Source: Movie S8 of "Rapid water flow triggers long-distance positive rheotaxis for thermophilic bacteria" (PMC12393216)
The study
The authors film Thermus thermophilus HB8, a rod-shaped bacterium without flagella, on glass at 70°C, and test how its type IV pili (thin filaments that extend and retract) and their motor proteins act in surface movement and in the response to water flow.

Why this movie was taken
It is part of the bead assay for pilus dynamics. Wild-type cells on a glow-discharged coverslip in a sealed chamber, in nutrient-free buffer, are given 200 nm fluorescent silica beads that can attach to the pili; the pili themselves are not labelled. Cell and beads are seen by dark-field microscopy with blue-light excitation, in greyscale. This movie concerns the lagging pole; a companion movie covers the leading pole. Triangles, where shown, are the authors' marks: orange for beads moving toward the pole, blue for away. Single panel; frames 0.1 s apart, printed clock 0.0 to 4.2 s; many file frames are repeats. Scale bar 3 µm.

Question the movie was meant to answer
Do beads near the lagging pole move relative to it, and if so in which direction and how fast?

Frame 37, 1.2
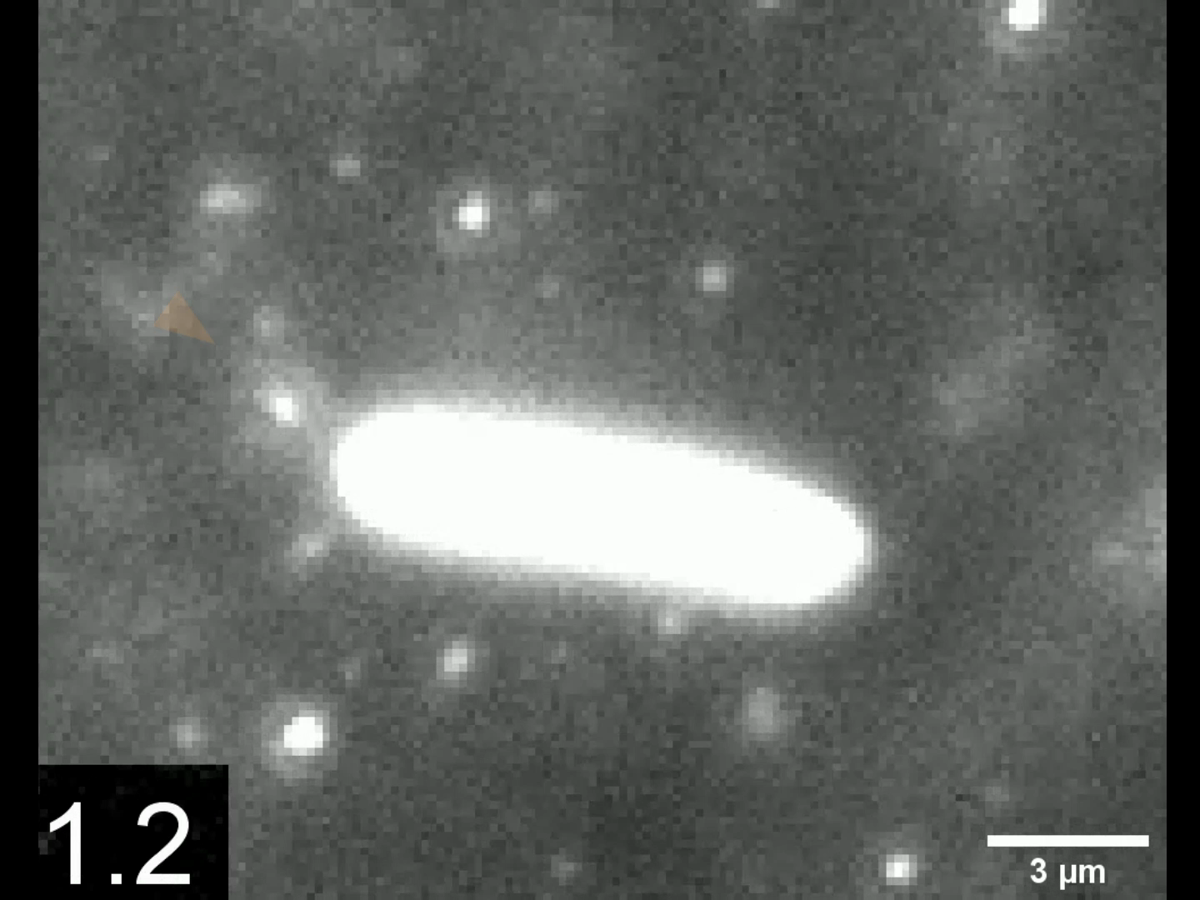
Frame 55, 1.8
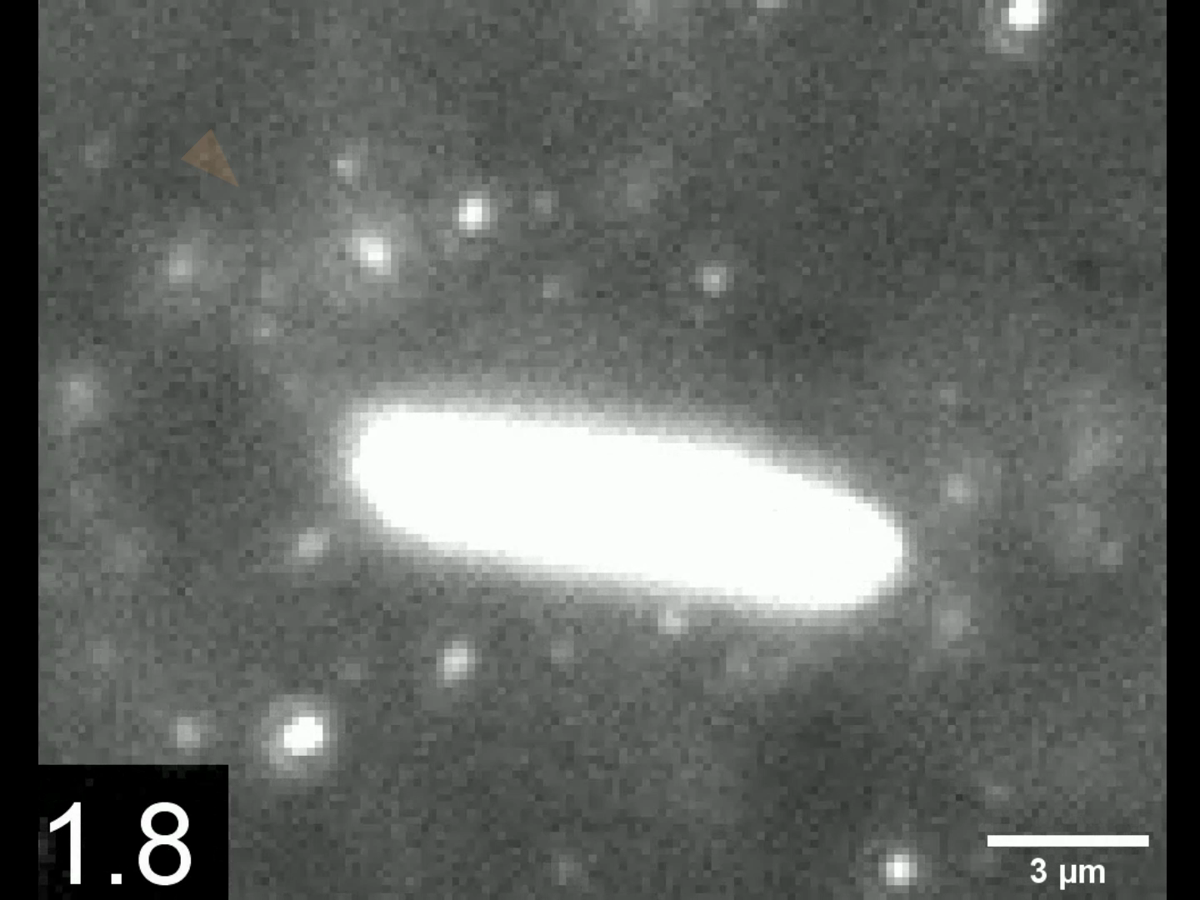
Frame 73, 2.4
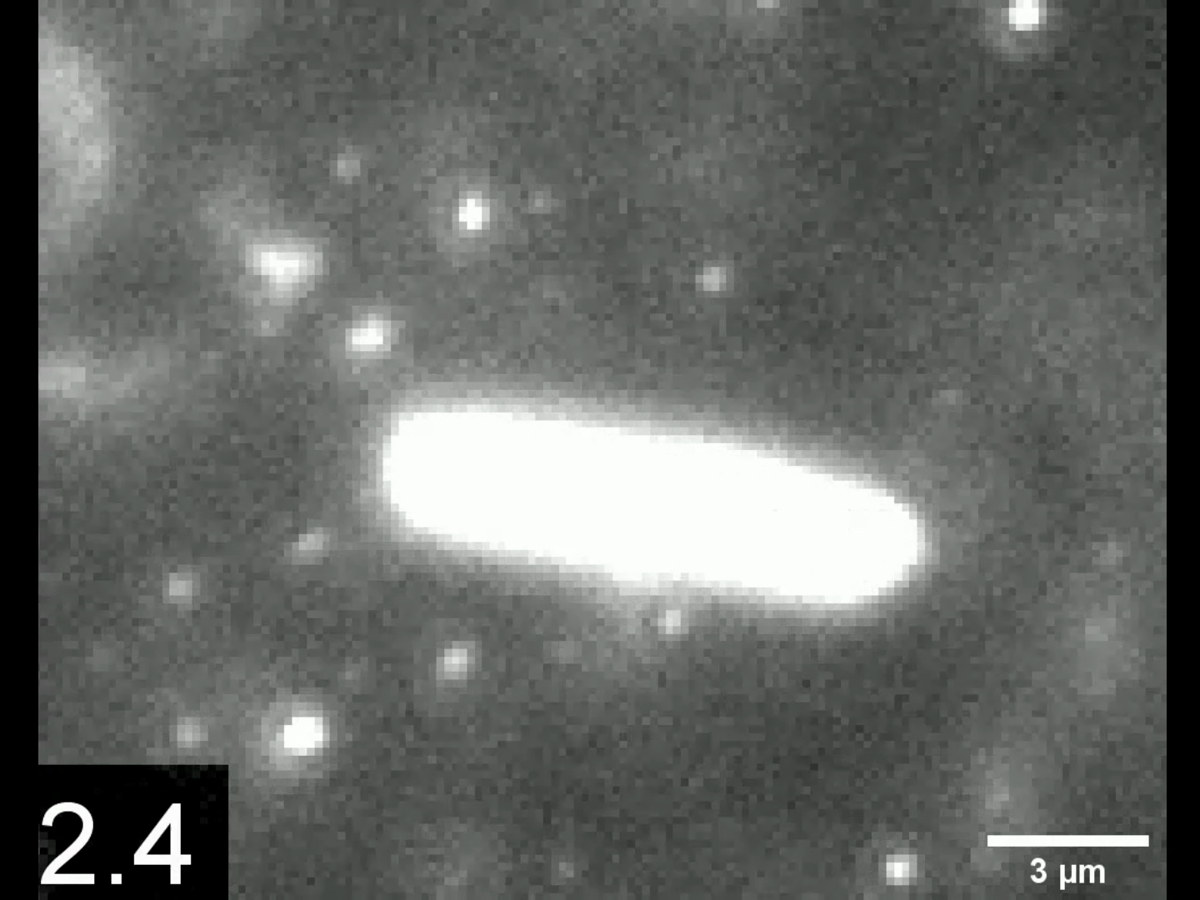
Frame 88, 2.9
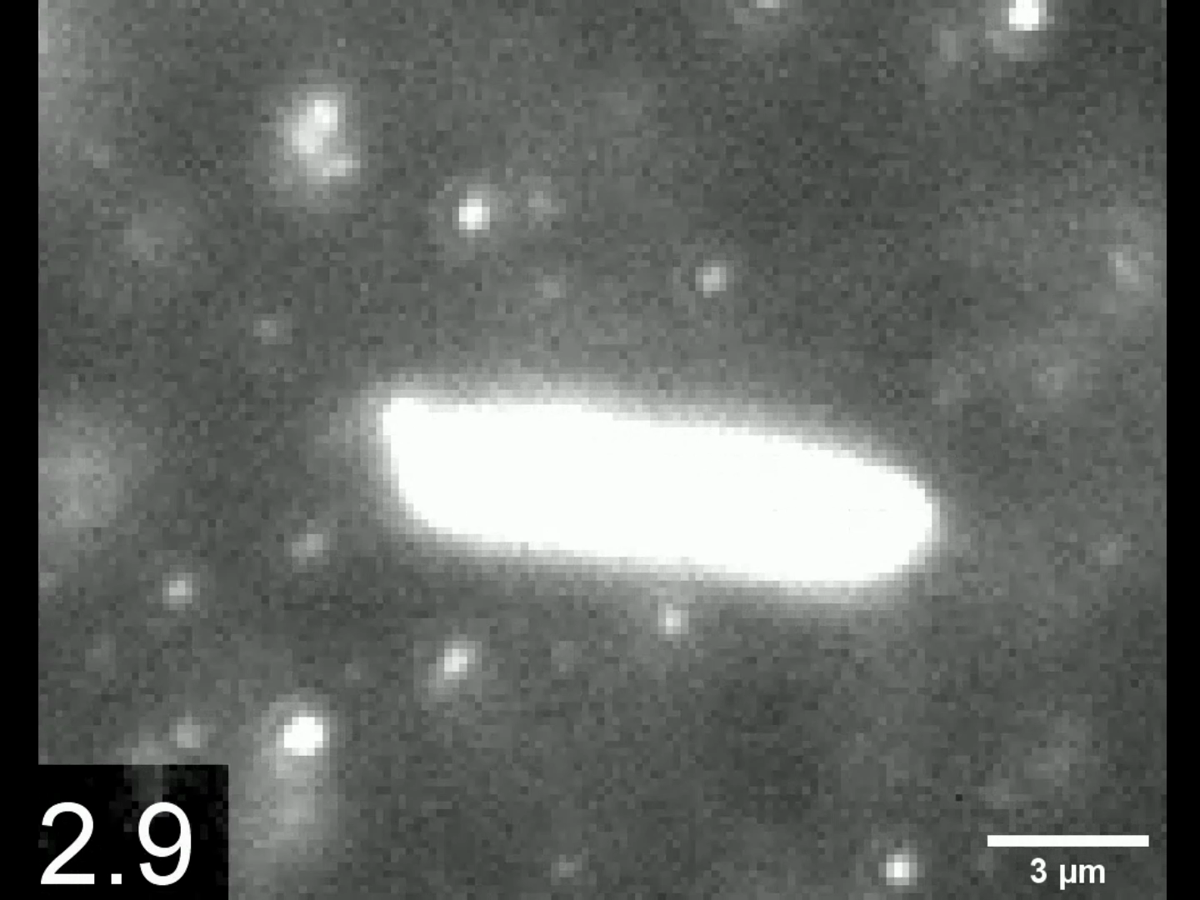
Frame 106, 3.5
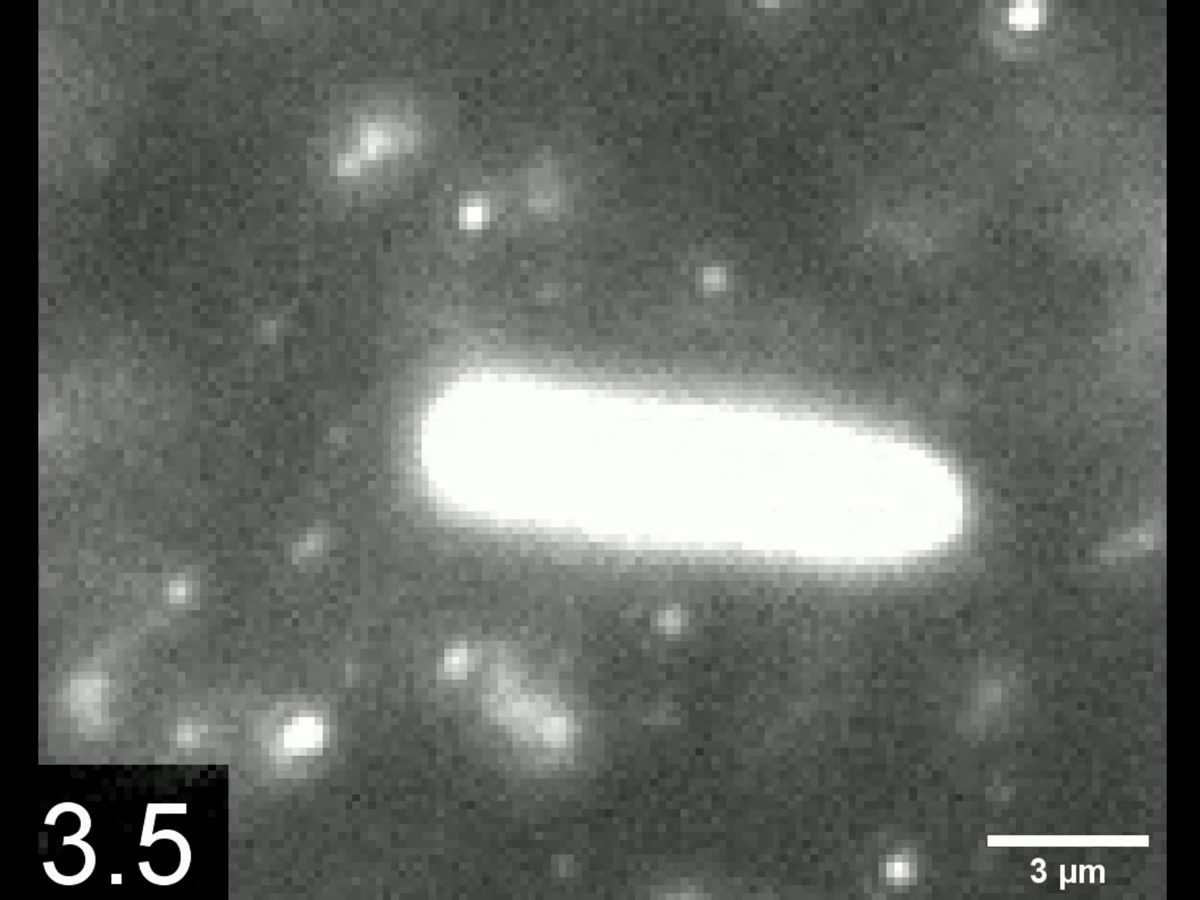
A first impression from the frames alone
The second bead moves far more quietly than a flexible tether should allow. From 1.8 to 2.8 the bead stays sharp and its sideways excursions are only a few tenths of a micrometre per frame, even while it is still 2–4 µm from the pole. A free 200 nm bead at 70°C should jump about a micrometre. Viscous drag at 3 µm/s on such a bead is only femtonewtons, too little to pull a floppy tether straight. Inference: the pilus may act as a stiff rod on this length scale, or the bead may be sliding close to the glass. The same bead was jumpier before 1.8, so something in its constraint may have changed.

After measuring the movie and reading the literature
A captured bead wobbles less than expected
One 200 nm bead being reeled in by a hot-spring bacterium wobbles sideways about a third of a micrometre per tenth of a second, roughly half of what a simple freely flexing tether would allow, but the movie cannot tell whether the pilus is stiff or the bead is slowed near the glass.

What cannot be tested comes first: bead height, exposure time and number of tethers are not available from this movie, so the cause of the quiet motion stays open. All claims concern one bead in S8, with one comparator bead in S7.

While the cell creeps to the right, a bead behind its lagging pole is drawn in from about 4 to 1.4 µm in one second, at 2.3-2.5 µm/s, near the paper's retraction speed. The first reader noticed that it hardly wobbles. Over nine steps its sideways movement has a median of 0.22 and an rms of 0.33 µm, with one step of 0.79 µm; a stuck bead is located to 0.01 µm. It is sharper than a free bead should be, but not as sharp as a stuck one: in 8 of 8 frames it is wider across the tether, by 0.21 µm on average. The claim that it was jumpier before 1.8 rests on one jump of four steps (p=0.22).

A simple simulation with bulk diffusion and the 5 µm persistence length used for gonococcal pili gives sideways steps of 0.74 µm, and 0.33 µm or less in 0.6% of runs. So that simplest picture is disfavoured for this bead.

Which assumption fails is not settled. With a full 0.1 s exposure, bulk diffusion matches steps and blur poorly at every stiffness tried (at most 8%), whereas a fivefold slowed bead matches in 56-72% whatever the stiffness; this favours slowing near the glass or extra tethers. But the wall alone slows only about 2.5-fold, and at that drag a stiff pilus does better (46-50% at 50-100 µm) than a 5 µm one (12%). With a 30 ms exposure a stiff pilus in bulk water also fits. Smear and steps larger sideways than along the tether fit a tether better than plain friction. Against a rod, the S7 bead moves more than a 50 µm persistence length predicts, Fig. 3A shows long pili bending, and this species' narrow pili are often curved.

The quietness itself recurs in the S7 bead (median 0.22, rms 0.40 µm, p=0.86), nearer the pole and with smear within frames. S9 could not be measured. Choosing beads that can be linked favours quiet ones.

The paper draws such a zigzag in Fig. 4B without analysing it and assumes straight pili in a 30° cone; S10 and S11 could not be displayed. What is new is a small number on two beads. Faster imaging with known exposure and height would decide.

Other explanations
1. A pilus or bundle with Lp of tens of µm, with ordinary near-wall drag: about 20%. For: Lp 50-100 µm with D 2.5 µm²/s matches in 46-50% at full exposure (20-23% at 30 ms); sideways smear exceeds axial. Against: the S7 bead's steps (0.40 µm) are larger than Lp 50 µm predicts (0.17-0.22) and fit Lp about 20 µm; Fig. 3A shows pili bending over several µm, most clearly in ΔpilT2, though under flow and fixed; the narrow pili are often curved in cryo-EM.
2. Selection or identity swap: about 15%. Only quiet beads can be linked at 10 frames/s and the reader picked this one; other beads come within about 1-2 µm at 2.1-2.5. An unmarked bead seemed quiet at 0.2-0.6, but refitting gave a jump to another spot and widths of 0.2-0.7 µm, so it is not evidence either way. Against: the bead is continuous from 1.8 to 2.8.
3. Pilus pulled taut by an end stuck to glass: about 10%. For: tension quiets without stiffness. Against: the bead moves 2-3 µm over the glass, so the attachment must slide; drag itself is only 2.3 fN.
4. Noise or display artefact: under 5%; stuck-bead SD 0.01 µm.

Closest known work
Nearest: PMC12393216 (source, opened): same assay, Fig. 4B draws the same kind of zigzag; it does not analyse it. Left as new: one number for sideways wobble on one bead per movie in two movies.
PMC8132470 (opened): models gonococcal pili as semiflexible, Lp 5 µm, with a thermal sweep region; same physics, other species, no bead.
PMC7203116 (opened): T. thermophilus wide pili almost straight, narrow (twitching) pili more curved in cryo-EM (about 40% against 13% above 2 µm^-1); frozen, no dynamics.
PMC12024867 (opened): review quoting the bead speeds; nothing found on bead fluctuation.
PMC13039148 (opened): structures of both pili; no persistence length in passages read.
PMC4806873 (abstract only): Lactococcus pili highly flexible; a different pilus type.

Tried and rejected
Change at 1.8: no support. Blur-against-steps as proof of slowing over stiffness: seemed decisive in a check, but weakened after sideways blur was measured directly and the grid rescored. Step autocorrelation: too few steps. Early quiet bead as comparator: mixed tracking. Lingering bead at about 5-7 µm (rms 0.57 µm per axis): tether status unknown and tracking by nearest peak, not used. Wide-radius follower: locked on to neighbours at the end. Frame-correlation control: dominated by static structure. S9 track: switched objects. Stuck-bead reference K: did not fit.

